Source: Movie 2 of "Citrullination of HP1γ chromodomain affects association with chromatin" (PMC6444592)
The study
The authors follow single HP1γ molecules in live mouse E14 embryonic stem cells, comparing wild-type protein with a mutant in which chromodomain arginines 38 and 39 are replaced by alanine (R38/9A, designed to mimic citrullination), with LIF or after 72 h without it.

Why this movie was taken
It is a representative recording of the mutant in cells kept with LIF. The cells stably express mEos3.2–HaloTag–HP1γ R38/9A, sparsely labelled with the HaloTag dye JF549 so that single molecules can be separated. Single greyscale channel, 561 nm excitation, oblique illumination. The 500 ms exposure is meant to blur diffusing molecules, so that only molecules staying in place appear as spots. Stated as 1000 frames at 500 ms; the file has 1000 frames but only about 500 distinct, so real time per file frame is uncertain. No clock or scale bar; the tracking methods imply about 156 nm per camera pixel, if the movie was not rescaled.

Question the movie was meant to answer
How long do individual mutant HP1γ molecules stay bound in cells cultured with LIF?

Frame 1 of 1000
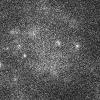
HP1γ is a chromatin reader that constantly exchanges between the nucleoplasm and chromatin. From other work, its chromodomain grips the H3 tail methylated at lysine 9, its chromoshadow domain dimerises and recruits partners, and the hinge between them can contact nucleic acids. Each grip is weak, so HP1 proteins usually come and go within seconds, leaving heterochromatin open to remodelling. In this mutant, arginines 38 and 39 of the chromodomain are alanines, removing two positive charges as citrullination would. That could loosen chromatin contact, though the chromoshadow domain and hinge may still hold some molecules. The experiment asks how long such molecules stay bound in embryonic stem cells kept pluripotent by LIF.

At the start, a small fraction of the JF549-labelled mutant is already immobile: a handful of compact spots, the clearest in the close-up and another across the field, are probably single molecules held on chromatin for most of an exposure. So the mutation does not abolish binding. The broad haze around them probably combines freely diffusing HP1γ, smeared during the exposure, with out-of-focus molecules and cell background. No nuclear border or dense heterochromatin focus is distinct, so the sites cannot be assigned to a chromatin type, and one frame says nothing about residence time.

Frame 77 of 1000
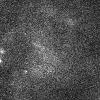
Mutant HP1γ is turning over on chromatin, with most visits short and a few lasting much longer. The clear spots across the nuclear haze are replaced within a few frames. New ones keep appearing, including two bright spots near frame 26 and a close pair at frame 39, each gone by the next sample about 12 file frames later. Loss could mean unbinding, JF549 bleaching or leaving focus, but the new spots suggest that other labelled molecules are still being captured.

Two sites behave differently. A dim spot at lower left, already present at frame 1, holds its place and brightness until 65 (roughly 16–32 s) and is gone by 67, an abrupt end that fits one molecule releasing or bleaching. Another, at the left edge, is occupied from 31 to 77, roughly 12–23 s. If each is one stable molecule, the chromoshadow domain, hinge or remaining chromodomain contacts probably hold it. A third site, also at lower left but nearer the centre, is held at 67–71, empty at 73–75 and faintly marked again at 77, either recapture at one site or a blinking dye. The close pair could be two neighbouring molecules, but it does not demonstrate dimerisation.

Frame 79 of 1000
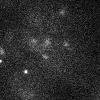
A mutant HP1γ molecule is now firmly held at the inner lower-left site, where the spot goes from faint to bright and compact within two file frames (0.5–1 s). A molecule may have landed partway through the exposure at 77 and then stayed for the whole of this one. A JF549 blink or a small focus shift in one molecule bound since its appearance at 67 would look similar, so the site's residence time remains open.

Binding at the left edge involves two neighbours of different age. The upper spot, held since 31, dims and spreads, which suggests release, local movement or defocus. The lower one was absent at 75, arrived at 77 and is now compact and brighter, so it is a new capture.

Several soft patches also appear across the central haze and above it. They are too broad for stationary, in-focus molecules, and are probably HP1γ moving slowly or making contacts shorter than the exposure, or molecules out of focus. They stand out partly because the haze falls to about half across the whole field in this frame while the bound spots do not dim; a fall that sudden and uniform is probably instrumental, not a loss of nuclear HP1γ.

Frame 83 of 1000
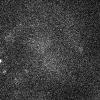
Two mutant HP1γ molecules leave chromatin at about the same time. At the inner lower-left site the spot stays compact from frame 79 to 81, so it was held through at least two exposures, but by 83 only a faint trace remains. That limits this bright phase to under six file frames (about 1.5–3 s). Unbinding would fit HP1's weak, reversible grip, and the trace could be a molecule leaving partway through the exposure, but JF549 bleaching or blinking would look the same.

The upper left-edge site also ends: occupied from 31 to 81, roughly 12–25 s, it is empty by 83. The mutant therefore supports prolonged occupancy, though rebinding remains possible. Its lower neighbour, captured at 77, stays sharp, so a general focus shift is unlikely.

The central soft patches at 79 are gone by 81, when one appears elsewhere, and it too is gone by 83. This rapid turnover supports mobile or briefly touching HP1γ. A weak spot near the left edge returns by 83 to a place also marked at 73–75, perhaps another capture there. The haze, still low at 81, is recovering across the field by 83, while the bound spots have kept their brightness.

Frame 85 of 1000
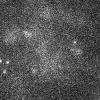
Chromatin captures several mutant HP1γ molecules within about one exposure. A sharp spot appears beside the remaining left-edge site, already in place at frame 84, and another lands across the field, just above a soft patch. Frames 84 and 85 look like one duplicated exposure, so each new molecule has shown itself still for only about 0.5 s. The haze returns to its usual level here, but bound spots did not dim when it fell, so its recovery does not explain the new spots. Several arrivals together could be chance, since reversible binding at many sites is random; dyes recovering from a dark state or molecules entering focus would look similar.

The weak spot below the left-edge site is still held at the place it marked at 83, which supports a capture. The left-edge site itself stays occupied, but only since 77, roughly 2–4 s, so it is so far a short stay. The trace at the inner lower-left site is no longer distinct.

Broader patches near the upper left and right probably report molecules moving within a confined region or lying out of focus, rather than stable binding.

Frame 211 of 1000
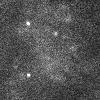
Chromatin now holds one mutant HP1γ signal far longer than its neighbours. A bright spot at lower left, absent at frame 89, appears at 91 and is present in every second frame through 211, roughly 30–60 s, shifting by no more than about 0.1–0.2 µm. With gaps of at most about 1 s to hide in, repeated exchange is less likely than one stable stay. One anchored molecule would fit, probably through chromoshadow or hinge contacts, and would mean that losing arginines 38 and 39 does not rule out long binding. It is no brighter than many brief spots, so brightness gives no reason to call it an aggregate.

A place just beside it fills briefly again and again, at 101, 127, 139–141, 191 and 201–203, empty in between while the main spot stays on. Nearby sites recapturing passing molecules would fit, as would a blinking dye.

Other contacts remain brief. The lower left-edge site, captured at 77, is empty by 89, through release, bleaching or defocus. A short central streak near 148 probably records one molecule moving during exposure. By 211, a bright spot at upper left and a softer one nearer the centre appear, consistent with continuing capture.

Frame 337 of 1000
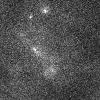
The long-lived mutant HP1γ signal at lower left has now ended. It is present in every second frame from 91 to 279, roughly 47–94 s, and is gone by 281. It becomes about one and a half times brighter from near 235, and neighbours appear beside it at 223–225 and 253, so a second molecule may have joined the same patch; a slight shift into focus would look similar. The final loss comes in one step, at full brightness. That fits release of the held material together, departure from focus or one bleaching dye, and fits independent bleaching of many dyes in an aggregate poorly.

A separate bright signal appears at 293 near the left edge and shifts about 1 µm to the field border by 301, remaining there until 307. Nothing comparable lies near the old site from 283 to 291, so it is probably a different object, perhaps several molecules on moving chromatin or an aggregate.

Elsewhere, turnover continues. The two upper spots of 211 do not persist. A central-left site is captured abruptly at 305 and occupied without a break through 337, roughly 8–16 s. Its neighbours at 313 and its tail now suggest local movement, or mobile molecules beside it. The haloed top signal and broad lower patch are probably poorly confined or out-of-focus molecules.

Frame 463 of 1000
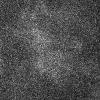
Mutant HP1γ ends one prolonged hold, and resolvable contacts then become sparse for a time. The central-left site, captured at 305, is occupied in every second frame through 411, roughly 26–53 s, without lasting movement or decline in brightness. It is weak at 413 and empty by 415. An abrupt end after a steady stay fits one molecule releasing, or one dye bleaching. Its image is somewhat blurred throughout, probably through slight defocus or local chromatin motion. A diffuse signal just below at 421 follows several empty frames, so it is more probably a new contact than the same molecule displaced.

Elsewhere, capture stays brief and uneven. Several spots occupy the upper nuclear region near 400, and a bright pair appears at left at 429. Frames 433–435, 449 and 453 show no distinct spot, yet bright contacts lie between them, at 443–447 and 457–461, before 463 is again empty. So binding becomes rarer without stopping. The broad haze persists, so fluorescence remains. Chance gaps between rare contacts explain this most simply; bleaching of the labelled pool or a focus change cannot be excluded, and it need not mean weaker chromatin affinity.

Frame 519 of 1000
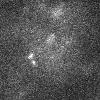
Chromatin resumes capturing mutant HP1γ after only a few empty frames: none is distinct from 463 to 467, and a bright molecule is held by 469. Contacts stay sparse to about 497, with single compact spots at 481–483 and 491, then several molecules are held from 499 onward. Exhaustion of the labelled pool now looks unlikely; chance gaps between rare contacts fit better, though recovery of focus or of dark dyes could contribute.

Some sites are revisited rather than held. A left-side site is bright at 501, empty at 505–507 and bright again at 509. In the central pair near 500, the weaker member's site is marked at 499–501, empty at 503–507 and bright again at 509–513. Recapture at a favourable site or a blinking dye would fit both.

A true stay begins nearer the lower left, where one molecule is held from 509 through 519, roughly 2.5–5 s. An elongated neighbour joins it at 513 and keeps nearly the same place and shape to 519; it may be two close molecules or one held on locally moving chromatin. By 519 a diffuse streak lies in the centre, suggesting motion or defocus.

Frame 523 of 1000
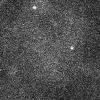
The bound population of mutant HP1γ is completely replaced within four file frames (about 1–2 s), as old contacts end and chromatin captures molecules elsewhere. At lower left, the elongated signal is gone by 520 while its compact neighbour remains, so a general focus shift is unlikely. It had kept its place through several exposures since 513, so it was held and not merely passing; losing it all at once fits one molecule on locally moving chromatin more simply than two bound ones, though bleaching is possible. The neighbour, on since 509, lasts through 521 and is empty by 523, a visit of roughly 3–7 s if no rebinding occurred.

Near the top, a faint spot at 520 becomes bright and compact by 523. A molecule probably landed partway through the earlier exposure and then settled, although a recovering dye or a focus change would look similar. Another molecule is held at right, where nothing was distinct at 520. The central streak and broad upper patch of 519 vanish by 520, supporting mobile or out-of-focus HP1γ rather than stable binding.

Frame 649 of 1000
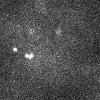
Mutant HP1γ repeatedly marks one small region left of centre, while a nearby left-side site stays occupied. The region is bright at 581–587, 605–609, 621 and 641, empty between these visits, and holds a close pair by 649. The left-side spot stays sharp through the later gaps, so a general focus shift cannot explain them. A local cluster of binding sites would probably favour such recapture, although dyes recovering from a dark state, or a small aggregate, could look similar. The pair again does not prove dimerisation.

The left-side site is occupied in every second frame from 587 to 649, roughly 15–31 s, another sign that the mutant can be held for long periods if no rebinding occurred. Its softer neighbour comes and goes, marked at 605–613, 619–621, 627 and 641–647 and absent at 649, so this too is a revisited place, not one contact simply lost.

Elsewhere contacts look looser. The right-hand site of 523 is marked to about 535, and a broad streak covers it near 544, probably from one or more moving molecules, gone by 565. A central signal near 543 is gone within a few frames; a compact molecule at 565–569 close by is a separate, later capture.

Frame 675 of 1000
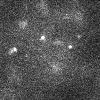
Chromatin again holds mutant HP1γ at two neighbouring positions left of centre. The pair of 649 loses its right member by 651, while the left one stays bright through 653, is only a trace at 655 and is gone by 657. Signal then returns to about the same two positions at 665–667, mostly on the right, and only a trace on the left remains by 675. Clustered binding sites could recapture molecules here, but blinking dyes on molecules that never left, or a small aggregate, would also return to the same places.

The left-side site stays occupied throughout, now roughly 22–44 s since 587 if no rebinding occurred. The softer signal beside it, intermittent since 605, is weak at 661, missing at 663 and then present in every second frame from 665, so a longer hold may have begun there; it is probably a less confined molecule, or one slightly out of focus. Elsewhere contacts are brief: two upper spots at 657 are gone by 663. Two compact spots, absent at 671, then appear by 675, consistent with new captures within about 1–2 s.

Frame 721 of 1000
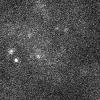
Mutant HP1γ ends one long stay on chromatin while its neighbour persists. The left-side site stays compact through frame 691, roughly 26–52 s since 587 if no rebinding occurred, and is empty by 693. The loss is a single step at full brightness, as unbinding or bleaching of one molecule would give; the neighbour is unchanged across it. A compact spot beyond the neighbour at 697 follows a gap and is more probably a new capture than the same molecule displaced.

The softer neighbour stays near one place in every second frame through 721, roughly 14–28 s since 665. Such persistence rules out free diffusion of a single molecule. It is probably tethered to locally moving chromatin or bound at another depth, though repeated binding, two close molecules or a small aggregate is possible.

Most other visits are short. Of the two captures at 675, the right-hand one is gone by 677; the other is missing at 677–681, marked again at 683 and then gone. Just below the persistent signal, one site is held at 701–703 and 707–711 and marked again at 721, with another spot nearby at 713, so chromatin keeps capturing molecules here.

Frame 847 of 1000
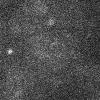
Chromatin keeps its hold on one mutant HP1γ signal while nearly every other contact turns over. The left-side signal is present in every second frame since 665, now roughly 46–91 s and about as long as the hold of 91–279. It also changes character. It is broad at 721 and distorted at 763, then narrows between about 775 and 815 to the size of an ordinary compact spot, losing some 40% of its light. A second, closely placed molecule leaving would fit both changes. Calmer local chromatin or a better focus could explain the narrowing, but less easily the lost light.

Just below it, the site of 721 is marked briefly again at 745, 759, 773–779, 785–787 and 801, and is empty between while the neighbour stays on. A favourable site recapturing HP1γ would do this, but so would a blinking dye.

Elsewhere, a bright molecule left of centre at 741–743 and the upper spots from 763 to 826 do not persist at their sites; most compact spots last one or two sampled frames, about 0.5–2 s. Broad central patches near 805 and 826 fit mobile or out-of-focus HP1γ.

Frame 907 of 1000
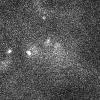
Chromatin still holds the long-lived mutant HP1γ signal on the left, while other contacts lapse and then return. The site is occupied in every second frame, now roughly 60–121 s since frame 665. It dims at 857 and is slightly elongated near 897, but these are brief; it keeps the narrow outline reached by about 815, which therefore looks like a lasting change. A signal that has settled to one molecule, or to calmer chromatin, fits this. Its position creeps by only about 0.1 µm, as slow chromatin or nuclear movement would produce.

A site left of centre is marked at 851, then at 863–865 and 869–873, with a gap at 867, by a molecule that blinked or was recaptured. From 877 to 895 few other contacts are distinct, although the long-lived signal stays sharp, so this probably reflects few captures rather than lost focus. Contacts then become more frequent: a bright right-hand molecule at 897 is gone by 899, and a strong, elongated signal appears left of centre by 907, perhaps two close molecules or one shifting. The broad patches brightening centrally beside it fit mobile or out-of-focus HP1γ, not stable binding.

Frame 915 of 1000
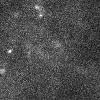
Mutant HP1γ loses its strongest new contact within seconds, while the long-lived left-side signal stays in place and compact, now occupied for roughly 62–125 s since frame 665. Because that signal remains sharp, a general focus shift cannot explain the loss. The left-of-centre signal is bright from 907 to 909 and gone by 911, and a faint trace there at 912 could be brief rebinding or a blinking dye. Its compact neighbour at 909 gives way to a broad patch at 911, which suggests one molecule let go and began moving locally, although a different mobile molecule would look similar.

At the lower-left edge, signal is present throughout but shifts and changes shape, from haze to a compact or elongated spot and back to a soft one. This suggests HP1γ confined within a region with intermittent holding, or exchange among several molecules.

Near the top, two molecules appear at 915 where only a weak streak lay at 912. The lower is compact and probably newly captured; the upper is softer, so less firmly held or out of focus.

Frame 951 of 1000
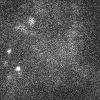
Mutant HP1γ keeps one exceptionally long hold on chromatin while neighbouring contacts form and end within seconds. The left-side signal is present in every second frame, now roughly 72–143 s since frame 665. It stays compact, and has crept about 0.3 µm since 693, probably with its chromatin or nucleus.

The strongest event is near the top, where the two molecules of 915 give way to a bright, broad signal at 917–921 that collapses to a weak spot at 923 and is gone by 925. Several molecules gathering briefly in one small region would fit, as would a bright object crossing focus.

Other contacts are revisited or intermediate. Right of centre, bright spots at 921 and 927 and a weak one at 933 lie close together but the site is empty at 923–925 and 929, so these are separate visits or a blinking dye, not one stay. One molecule near the top is dim but nearly fixed from 933 to 949 with a single dip, at least about 4–8 s without rebinding.

Around the long-lived signal, softer neighbours at 927, 933 and 939 lie progressively farther away, perhaps one moving molecule, perhaps several. Below it, a bright spot is held at 939–943 and another, elsewhere, at 951, so separate captures are likelier than one continuous stay. The broad upper patches at 951 fit poorly confined or out-of-focus HP1γ.

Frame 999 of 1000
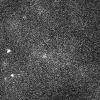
Mutant HP1γ ends the recording as it has behaved throughout, with a few lasting holds among many brief ones. The left-side signal stays compact and present in every second frame, now roughly 84–167 s since frame 665. If this is one molecule, contacts outside the altered arginines probably anchor it, but rapid recapture or an aggregate remains possible.

Below it, nearly the same site is marked at 951–953, 973–975 and 987–991 but empty between, while the left-side signal stays sharp. A favourable chromatin site recapturing HP1γ would fit, as would a blinking dye. By 999 a compact spot lies farther toward the lower left, a new capture or a displaced molecule. Two weaker signals near the edge return to almost fixed places from about 971 to 995 (about 6–12 s), with short gaps, perhaps bound slightly out of focus.

Elsewhere, the upper spot at 967–969 and the right-hand spot at 991 each last only a frame or two. The mutant clearly can be held for long periods, but whether its binding is weaker needs the wild-type comparison.

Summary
HP1γ moves through the nucleoplasm and makes short, reversible contacts with chromatin through its chromodomain, chromoshadow domain and hinge. The R38/9A mutant still does this. Spots are present at frame 1, and new ones keep appearing to frame 999, about 250–500 s in all because the frame interval is uncertain. Most visits are brief: followed in every second frame, about 70% of spots are seen only once and about 96% last no more than about 2–4 s. A few sites stay occupied far longer: 1–65 (16–32 s, already bound at the start), 31–81 (12–25 s), 91–279 (47–94 s), 305–411 (26–53 s), 587–691 (26–52 s) and 665–999 (84–167 s, still occupied at the end). Several of these end abruptly, as release or bleaching of one molecule would. Contacts were sparse from about 430 to 497, with empty frames such as 463–467, but never stopped for long, and recovered, so labelled protein was not exhausted. The haze halved briefly at 79–81 across the whole field without dimming bound spots, probably an instrumental change. Broad patches came and went, probably mobile or out-of-focus molecules. I saw no lasting trend in binding.

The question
The movie answers this partly. In cells with LIF, mutant HP1γ occupancy ranges from about one exposure to over a minute, with short visits predominating and rare long ones (91–279 and 665–999). These are apparent occupancies, not residence times: rapid rebinding or an aggregate can lengthen them, and bleaching, blinking or defocus can shorten them. The first long stay is cut off by the start and the longest by the end of the recording. The 500 ms exposure also hides briefer contacts. The companion movie of wild-type HP1γ with LIF shows the same mixture, with about 96% of visits equally short and two very long holds, so one cell of each reveals no obvious difference. A mean lifetime, and any effect of the mutation, needs many cells and bleaching correction.

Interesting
1. The longest holds lie toward the left (31–81, 91–279, 587–691, 665–999), mostly outside the brightest haze, though the hold of 305–411 lies at its margin. They could mark peripheral heterochromatin or a neighbouring nucleus, but also dye stuck outside nuclei. Location is fairly certain, meaning is not. Lamin and DNA co-imaging, plus a dye-only control, would test this.

2. Some sites empty and refill while a nearby signal stays sharp: left of centre (581–667), and just below the longest-held signal (701–801, and at another place 951–991). Clustered binding sites could recapture HP1γ, or dyes could blink. The refilling is well supported, the cause is not. Labelling with two HaloTag dyes would show whether different molecules visit one site; fixed cells would measure blinking.

3. The signal held from 665 is broad until about 775, then narrows by 815 to an ordinary compact spot with roughly 40% less light, and stays narrow to the end. The signal held from 91 does the reverse, becoming about one and a half times brighter near 235 before vanishing in one step at 279–281. A second molecule leaving the first and joining the other would fit, as would changes of focus or local chromatin motion. Confidence is good for the changes, low for the cause. Bleaching-step counts, a tracked chromatin locus, and chromoshadow or hinge mutants would help separate these.

